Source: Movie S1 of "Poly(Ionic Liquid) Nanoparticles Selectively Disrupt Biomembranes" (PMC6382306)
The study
The authors expose giant unilamellar vesicles (GUVs, cell-sized lipid membrane spheres used as model membranes; no living cells) to positively charged poly(ionic liquid) (PIL) nanoparticles, about 25-28 nm across, and compare neutral, negative and positive membranes.

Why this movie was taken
In bulk incubations the history of each vesicle is unknown, so a microfluidic device (channel height 40 µm, BSA-coated walls) was used to hold a fixed group of GUVs while the surrounding fluid is exchanged. The membranes are 90% DOPC and 10% negatively charged DOPG. GUVs were grown in sucrose and flushed with osmotically matched glucose; 0.1 mM PILs (monomer concentration) then enter from the right at 2 µL/min. Single-panel phase contrast, 20x objective, no fluorescent marker. The sucrose inside and glucose outside differ in refractive index, which gives the vesicles their optical contrast; a bright halo outlines each vesicle. The stated recording rate is 13 frames per second, but the file seems to repeat frames, so real timing is uncertain. No clock or scale bar is printed.

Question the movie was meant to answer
How, if at all, do individual negatively charged vesicles respond over time when the nanoparticles arrive?

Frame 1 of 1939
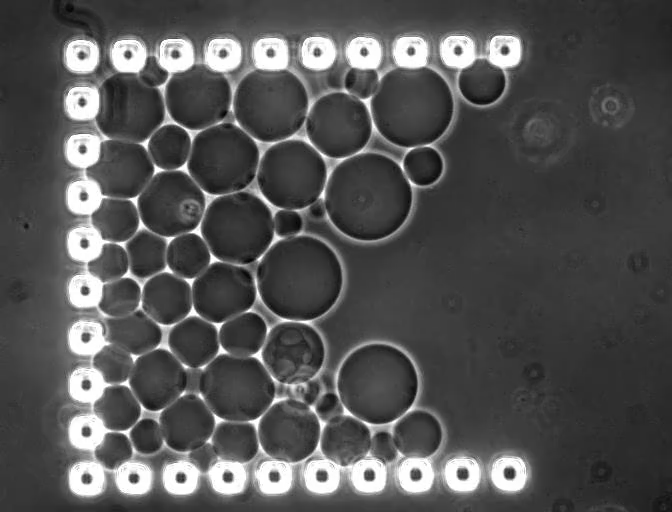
These are giant vesicles, each a single closed lipid bilayer around a sucrose solution, with no cytoskeleton or metabolism. Anything they do must come from membrane mechanics, electrostatics and osmosis. The bilayer is fluid and bends easily but hardly stretches; it holds back sucrose while letting water through. One lipid in ten is anionic DOPG, so neighbouring vesicles should repel weakly, while cationic PIL nanoparticles should be drawn to them. The experiment asks what that attraction does: nothing, a coating, bridging between vesicles, added tension, leakage, fusion or rupture.

At the start the vesicles are intact and have kept their sugar, since their lumens stay dark against the glucose outside and their haloes are sharp. Flow from the open side holds several dozen of them against the posts. Deep in the trap they are squeezed into rounded polygons with flattened contacts, so these membranes probably have some spare area; those at the open front remain nearly spherical. Most look empty, but one near the front encloses several smaller compartments, and another either holds a small bright inclusion or lies over one stuck to the channel surface. The fluid-filled gaps between vesicles are still open, giving the particles a route inward. The particles are too small to resolve, so their arrival can only be inferred from the membranes' response; none is evident yet.

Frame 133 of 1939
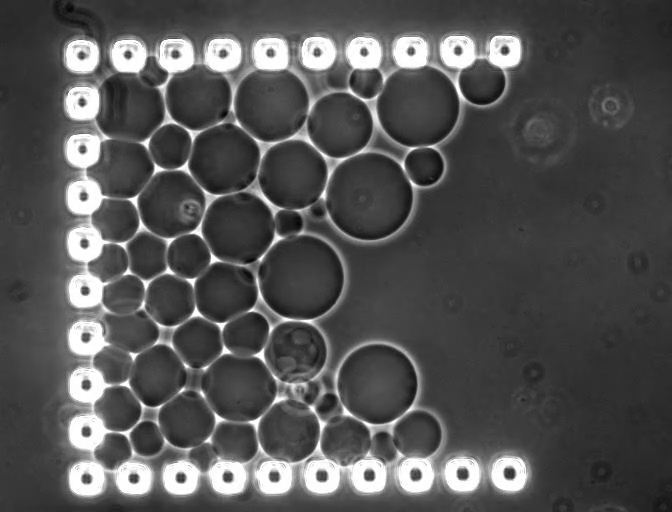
The vesicles are relaxing mechanically, with no clear membrane response to the nanoparticles yet. The pack loosens slightly. Several vesicles creep toward the open side, most clearly the large one near the upper row of posts, and the small vesicle wedged beside it becomes rounder as it gains room. Because these vesicles keep their diameters, swelling does not explain the spread. More probably the flow pressing them together has weakened, perhaps during solution exchange, and membrane tension is pulling squeezed vesicles back toward spheres. Repulsion between the anionic bilayers may help. That the vesicles separate so easily argues against strong bridging by cationic particles so far.

The compartments inside the multi-compartment vesicle keep rearranging while its outer membrane stays put, so they are mobile in a fluid lumen, stirred by thermal motion or by flow dragging on the outer bilayer. No vesicle bursts or fuses, and lumens remain dark with sharp haloes, so the membranes still hold their sucrose. Particles may not have arrived, or may have bound too sparsely to matter.

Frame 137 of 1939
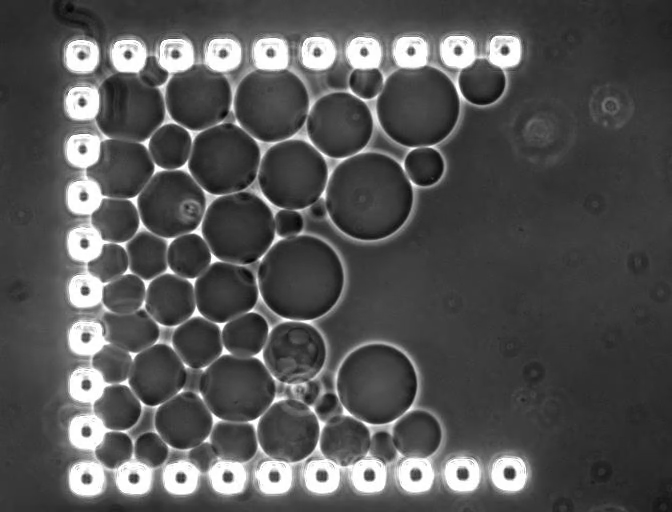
The pack rearranges locally, as a crowded foam or emulsion does, with no membrane response to particles visible yet. Near the rear of the lower post row, one small vesicle slips out of the pocket between its larger neighbours and settles closer to the posts. The large vesicle beside it shifts slightly toward the rear wall, and a fluid gap opens where the small one had been wedged. The slip is abrupt, then stops, while most of the pack barely moves. Probably stress stored in the squeezed contacts, or a small change in flow, pushed the small vesicle past a jamming point.

Its diameter and dark lumen are preserved, so it changed neighbours without measurable swelling or sugar loss. Since it slides free, at least these contacts are not firmly bridged, though the rest of the pack remains untested. The rearward shift suggests that flow still presses on this part of the trap, so the earlier idea of a general weakening of flow may be too simple.

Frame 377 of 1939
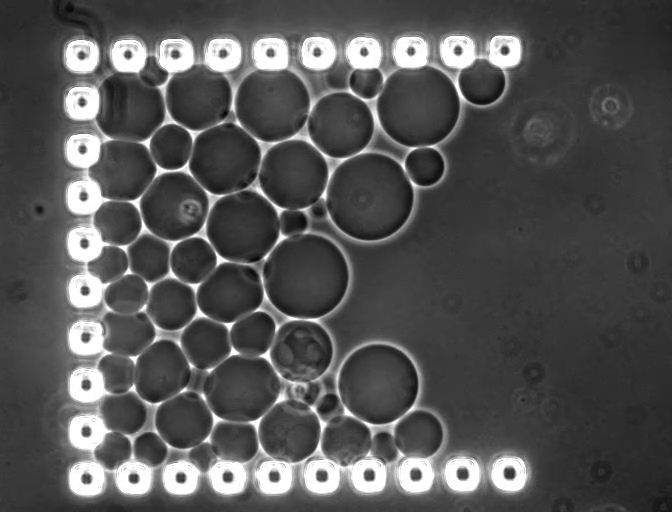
The pack is still relaxing, and the membranes show no identifiable response to the nanoparticles. The middle of the pack creeps slowly toward the open side: the large front vesicle, the multi-compartment vesicle and those behind them advance by a small fraction of a diameter, while vesicles beside the upper and lower posts barely move. Contacts inside the pack loosen slightly. Diameters hold, so the vesicles are being displaced rather than swelling. The likely drive is elastic recoil of squeezed membranes, with weaker flow pressing on them. This favours the earlier idea of reduced flow over the rearward push inferred from one local slip.

Relaxation is uneven: a small vesicle in the upper middle stays boxed between larger neighbours as one of them advances, so its bilayer bends to fit the space.

Inner compartments keep changing places, so they are not stuck to one another. Dark lumens and sharp haloes show that sugar is retained. Sparse particle binding could still go unseen, but there is no sign of tightening adhesion, leakage or rupture.

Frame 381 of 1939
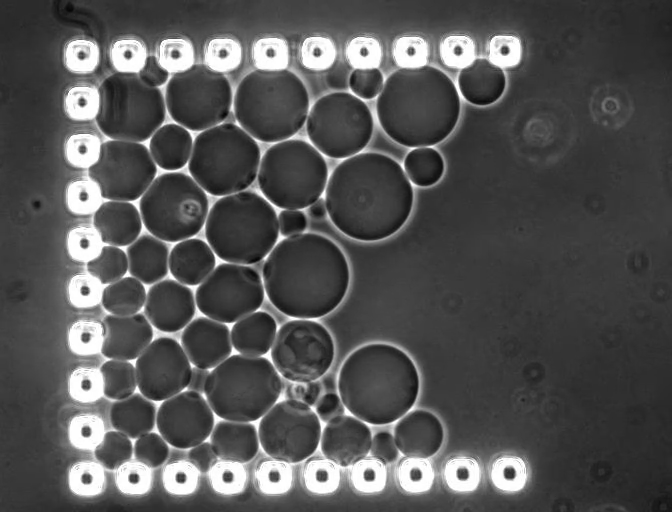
The pack yields abruptly at one spot near the rear wall, again like a foam, and nothing yet points to the nanoparticles. Near the rear lower corner, one vesicle moves off the posts into the fluid gap ahead of it, closing that gap against its larger neighbour and leaving fluid behind it. The vesicle just above shifts into the vacated space. Most of the upper half, including its large open-front vesicle, edges rearward by only 1-2% of a diameter, while the lower middle rows, with the multi-compartment vesicle, move outward by about as much. The lower front vesicle barely moves.

This looks like stress passed along the rear wall: squeezed vesicles push on one another until one contact slides. Because the two halves move in opposite directions within one step, the pack pivots about the slip; a general change in flow would have moved them together. The upper half also gives back much of its earlier outward creep.

The displaced vesicles keep their apparent size and dark lumens, so sucrose is retained with no visible swelling or rupture. Their sliding argues against firm bridging at these contacts, although particles may not yet have reached this deep corner.

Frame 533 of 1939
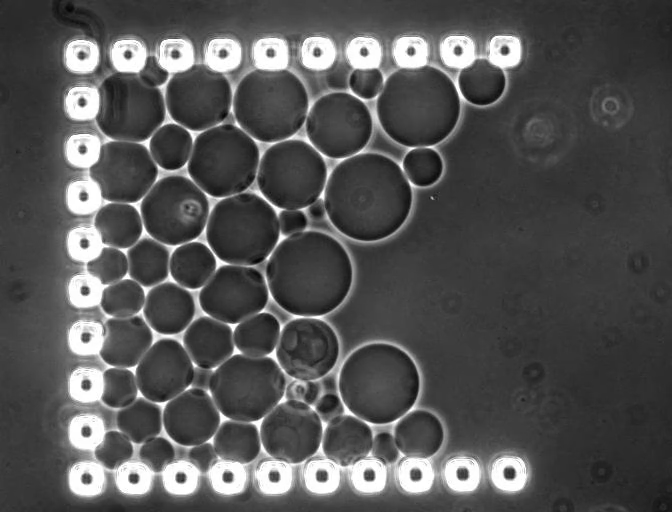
The pack keeps settling after the last slip, and the nanoparticles have not visibly changed any membrane. In the middle and lower pack, the large front vesicle, the multi-compartment vesicle and several behind them shift a little further outward. The lower rear vesicles also move away from the posts. Movement there is quickest early and then slows, as expected if squeezed bilayers are spending stored stress against viscous drag. The upper front vesicle edges slightly rearward instead, so the pack is rearranging internally rather than expanding as a whole.

A bright speck drifting from open fluid toward the front vesicles suggests flow still enters the trap, though its identity is unknown and it does not show that PILs have arrived.

Diameters and dark lumens hold, and the inner compartments still change places. Sucrose is therefore visibly retained, with no fusion or bursting. Continued small shifts argue against a rigidly bridged pack, but weak particle binding remains possible.

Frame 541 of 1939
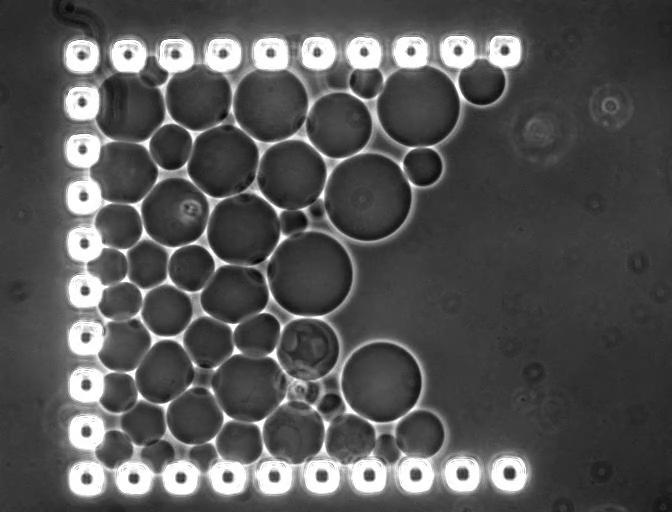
The lower pack slips again in one quick step, still behaving like a jammed foam, with no recognisable membrane response to nanoparticles. Several vesicles along the rear wall slide toward the lower corner by less than a tenth of a diameter. Those in the lower rows are displaced toward the open side, as are the large front vesicle and its small neighbour, while the upper pack hardly moves. Because the bilayers keep nearly constant area and enclose nearly constant volume, these vesicles probably transmit the push to their neighbours instead of shrinking. Release of a stressed contact, or a brief flow change, could start it. Repeated frames make the true speed uncertain.

Small vesicles in the middle rear become slightly rounder where contacts open, as expected when membranes are unloaded. Apparent sizes and dark lumens persist, so the bilayers still visibly retain sucrose. Renewed sliding near the rear wall argues against rigid bridging there, but cannot exclude sparse PIL binding.

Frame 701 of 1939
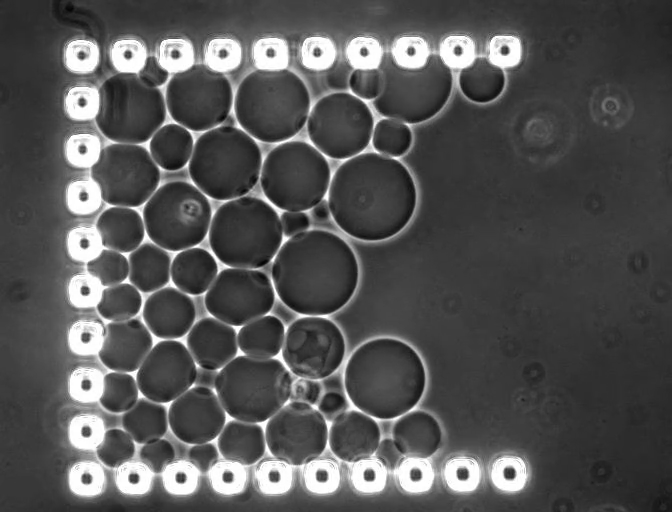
The upper front of the pack suddenly rearranges after a long stretch of slow outward creep in the middle rows. The large vesicle beneath the upper posts moves hard against them within a few frames, opening space ahead of the large front vesicle. The small vesicle outside this pair slips rearward into that space and takes a rounded-square outline, its fluid bilayer flattening where it presses on its neighbours.

Just before this, the outermost vesicle of all, a small one under the upper posts, draws in by about 5% and its halo weakens slightly, after keeping its size for the whole movie so far. It lies furthest toward the incoming fluid, so this could be the first membrane response to PILs. It is partly hidden by the posts, however, and may only have shifted.

The large vesicle's lower edge keeps its smooth curve and its lumen stays dark, so bulging into the gaps between posts is likelier than collapse, although the posts hide its upper edge. Fluid leaving through those gaps could drag it there. Reduced repulsion or adhesion caused by cationic particles could also draw the small vesicle inward, but one event cannot separate these causes. Elsewhere vesicles visibly keep their sucrose and size; no fusion or rupture is evident.

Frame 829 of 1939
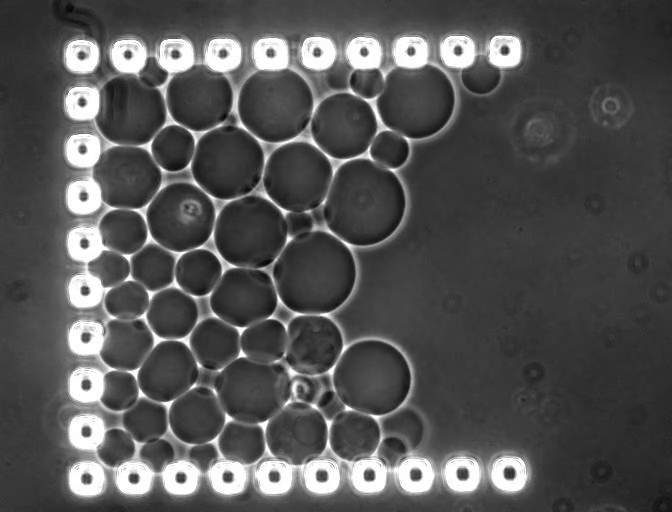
The vesicles furthest out are now shrinking and losing contrast, the first consistent sign of the nanoparticles. The outermost small vesicle, under the upper posts, steadily draws in and pales, and the small one at the lower front does the same without bursting. They sit at opposite ends of the open front and fade together while deeper vesicles stay sharp, so a focus change does not explain it; overlap with a smaller vesicle contributes only at the lower end. Sugar exchange through pores, with bilayer taken up by bound cationic PILs, fits best.

The large front vesicles, unchanged until now, also begin to narrow, though their lumens stay dark: the two in the mid-front by about 3%, the lower one by 4%, and the upper one by about 7% when it re-emerges round from between the posts. Interior vesicles hold their diameters within 1%, which is the contrast expected if particles reach the exposed anionic bilayers first. The large front vesicles mostly draw rearward while those behind creep outward, and the upper mid-front one flattens against its neighbour; inward flow could account for that movement, but not for the lost diameter.

The multi-compartment vesicle narrows slightly and its interior turns finer and less distinct late on, through rearrangement or breakdown of its compartments.

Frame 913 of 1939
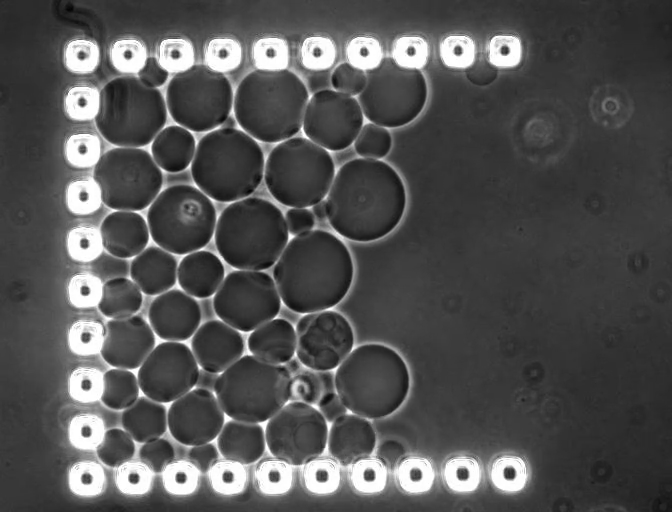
The exposed membranes are now probably losing both area and volume, strengthening the case that nanoparticles have arrived. The upper front vesicle narrows by about 10% and draws rearward, fastest late on. As it moves, the vesicle behind it abruptly narrows by about 5%, reaches 8% and does not recover, so it may have expelled solution through a brief pore; squeezing out of the plane is the alternative. The large ones lower along the front narrow gradually by about 3-4%, while interior vesicles keep their size. Because the shrinking vesicles stay smooth and fairly dark, simple osmotic water loss, which should leave slack membrane, fits poorly. Cationic PILs probably bind DOPG and take up or tighten bilayer, with solution escaping through brief pores.

The two outermost small vesicles, one at each end of the open front, fade almost to the surroundings without a visible burst. Their parallel course makes sugar exchange likely. A small rear-wall vesicle loses its sharp outline earlier but remains as a pale wedge in the gap between posts, so it was pushed into the gap rather than ruptured.

The multi-compartment vesicle moves outward with its compartments sharply visible again, so the earlier blurring was not breakdown.

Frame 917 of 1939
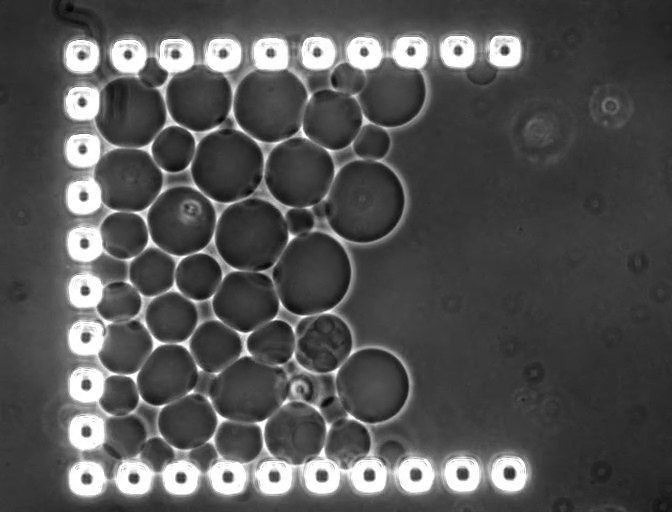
The pack collapses abruptly toward its lower rear corner because space there has suddenly been freed. The small vesicle in the corner loses its full outline, and its larger neighbour drops into its place, leaving a dark crescent of overlap beside the posts. The vesicle next in line slides in behind, and the lower and middle rows follow by smaller amounts, out to the multi-compartment vesicle and the large lower front one, while the upper pack barely moves.

The corner vesicle was probably squeezed between posts or pushed above or below its neighbour. Rupture cannot be excluded, but the crescent suggests that some of it remains. The displaced vesicles stay dark and keep roughly their size, so they show no measurable leakage during this step.

This looks like mechanical yielding rather than a direct nanoparticle effect. It also weakens the earlier use of rearward drawing at the front as evidence of bridging, since vesicles lost or displaced at the rear would draw the pack back too; the front vesicles' narrowing remains the stronger clue.

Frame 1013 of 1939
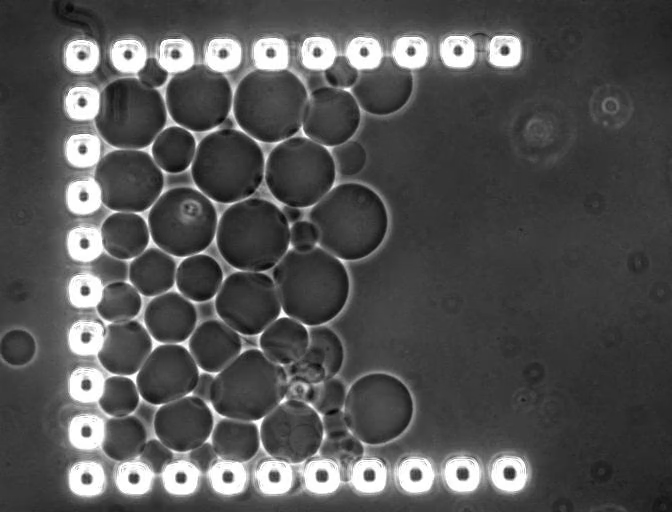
The vesicles along the open front are now losing contents and membrane area, while interior ones hold their size, the pattern expected if cationic PILs reach the exposed anionic bilayers first. The mid-front and lower front vesicles narrow by about 3-8%, and the upper one, partly hidden by the posts, by about 15%. They stay smooth and their lumens fairly dark, so area and volume fall together. Their haloes weaken unevenly, most in the lower one, so some sugar exchange probably accompanies the shrinkage. Bound particles probably take up or tighten bilayer, and brief pores relieve the tension.

In the multi-compartment vesicle, the compartments first gather at its inner side, leaving clear lumen toward open fluid, then move out past its outline and clump against the bright neighbouring structure. The paler outer membrane remains, so expulsion through a transient pore that reseals is likely, although overlap could mimic it. A small upper-front vesicle pales early while keeping its outline, suggesting sugar exchange, or defocus. Another beside the lower posts shrinks into an irregular form.

The lost corner vesicle was squeezed out: its dark crescent leaves the gap, and a vesicle bulges from the outer side of the same part of the wall, rounds up and drifts away, still dark. Passage between posts can therefore leave a membrane intact and its sugar inside.

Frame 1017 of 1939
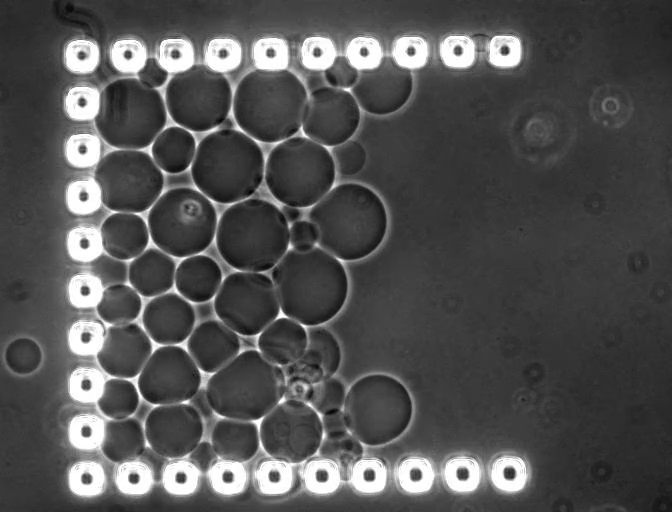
The lower rear of the pack yields again because a small vesicle wedged against the lower posts near the corner gives up its place. It loses its distinct dark outline but remains as a pale wedge in the gap, so it was pushed between the posts or under its neighbour rather than ruptured. Its larger neighbour slides down and rearward into the pocket, rounding up as it goes. The vesicles above and in front follow by smaller steps, out to the lower front, while the upper pack hardly moves. Their membranes reshape at the contacts but stay dark and keep roughly their size, so this is foam-like yielding without visible sugar loss.

Further forward along the same posts, a thin crescent of dark vesicle comes out on the outer side, drawn flat as it rounds a post. Another vesicle is therefore being squeezed through a gap while this happens, which shows that outflow through the posts is strong enough to extrude membranes. Particle-driven shrinkage could have helped either vesicle fit, but this is a guess. The free vesicle behind the rear wall drifts back toward the posts as the pack moves rearward, which argues against one uniform outward surge.

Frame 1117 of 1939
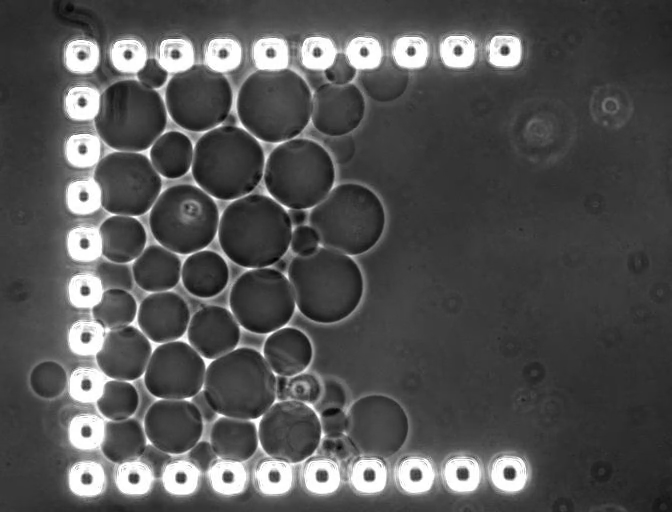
The vesicles at the open front are now leaking sugar as they shrink, so their bilayers are failing as barriers. The large lower-front vesicle loses about 40% of its edge contrast while narrowing by 8%; the one under the upper posts pales and narrows by about a fifth, and a small vesicle between the upper rows nearly fades out. Deeper vesicles stay dark and sharp, so a general focus change is not the cause. Cationic PILs probably bind the anionic bilayer, take up area and open pores that let sucrose and glucose exchange.

The multi-compartment vesicle goes furthest: its remaining compartments disappear from view early, then its outer membrane pales and vanishes, leaving the ring-like bright body beside it. The resealing suggested earlier therefore did not last, if it happened at all.

The two largest mid-front vesicles remain darkest of the front row, but they too narrow by 5-6% and their rims and haloes weaken by about a fifth, so they follow the same course more slowly. Interior vesicles round up as contacts open and the lower of these two moves outward, so the pack is relaxing, with no sign of bridging drawing it together.

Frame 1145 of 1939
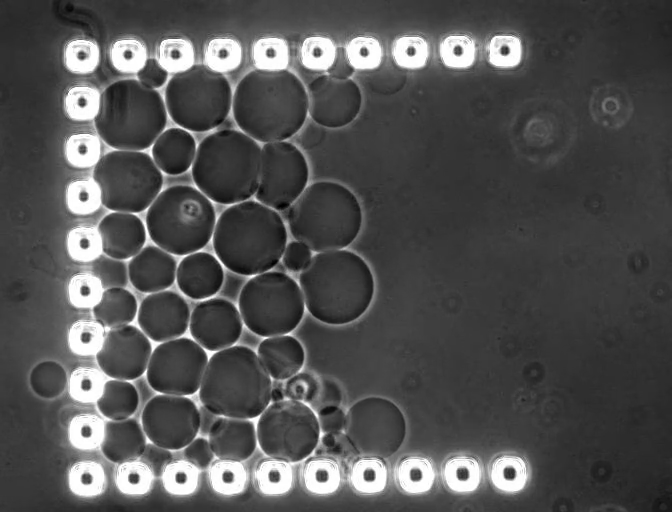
The upper front vesicle is now giving up its round shape, and probably volume too, as it closes against the large vesicle behind it. It first tapers slightly. Then it draws quickly rearward into a D-shape with a straight contact, and the fluid gap between the two bilayers disappears. Neither its height nor its outer face bulges to compensate, so leakage through brief pores is plausible, though it could partly have slid over or under its neighbour. PIL bridging of the two anionic membranes would explain the flattened contact; flow pressing them together is the alternative. This tempers my last remark that nothing suggested bridging.

The pale vesicle under the upper posts fades to a faint rim, consistent with sugar exchange nearing completion, although it also moves partly behind the posts. As the front yields, one mid-front vesicle draws inward while the one below shifts outward; both stay fairly dark. Deeper vesicles visibly retain their sucrose.

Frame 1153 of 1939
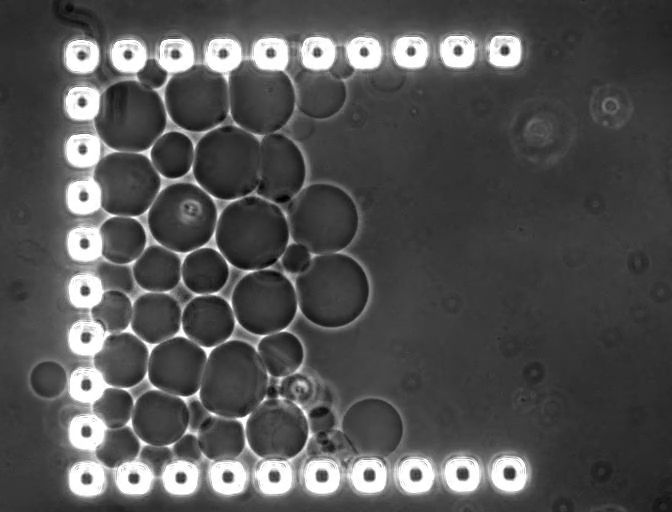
The pack yields in two quick steps, and the membranes are mainly being squeezed. The lower rows go first: the rear vesicles press into the gaps between posts, so their fluid bilayers take on scalloped outlines, and those in front follow rearward. The upper front then gives way. Its largest vesicle jams upward and rearward against the posts, narrows by about a tenth and flattens against its neighbour, and the small round vesicle beside it follows. Because this vesicle stays dark and probably bulges between the posts, as another did earlier, its narrowing need not mean lost volume.

Outflow through the posts is the likely drive, released once front vesicles shrank and jammed contacts weakened. A vesicle free behind the rear wall barely moves, though, so flow is not uniform. Two small mid-pack vesicles move slightly outward and fluid opens behind them, so these contacts are not firmly bridged. The D-shaped vesicle keeps its straight contact, still compatible with PIL adhesion. Interior lumens stay dark. The small upper-front vesicle looks slightly paler, from sugar exchange or defocus.

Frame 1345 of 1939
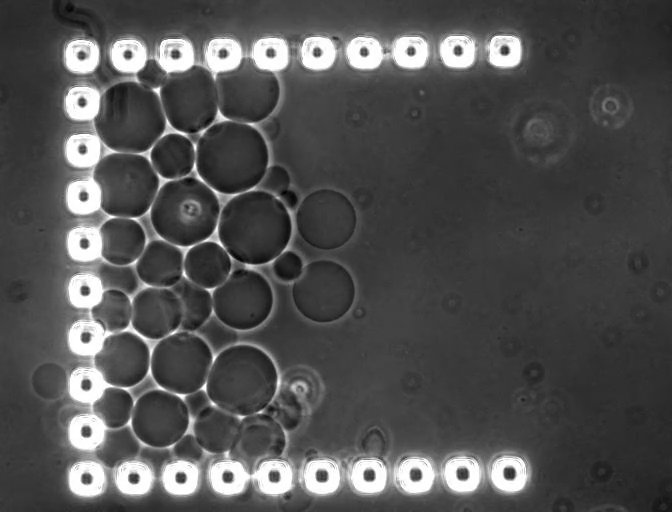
The front vesicles are now shrinking and leaking one after another while the deep ones keep dark lumens, so the damage fits PILs reaching exposed bilayers first. The isolated lower-front vesicle shows the course best: its lumen fades to match the surroundings while a closed rim remains, then the rim contracts to about half its diameter and ends as a small, pointed remnant. Sugar exchange through pores, with bilayer probably removed or condensed by bound PILs, explains this better than bursting.

The two large mid-front vesicles also narrow by about 15%, which for spheres means over a quarter of the area and nearly two-fifths of the volume, and they lose about half of their remaining edge contrast. This continues a decline already under way, so they differ from their neighbours in pace rather than in fate. A fluid gap opens behind them, and the D-shaped vesicle rounds up and dwindles while staying dark, so its straight contact was not lasting PIL adhesion.

As neighbours fade or shrink, the large lower vesicle relaxes toward a sphere. Late on, a middle vesicle slides over or under its neighbour, again probably mechanical yielding. The pale vesicle by the upper posts shrinks along them and disappears, perhaps through a gap.

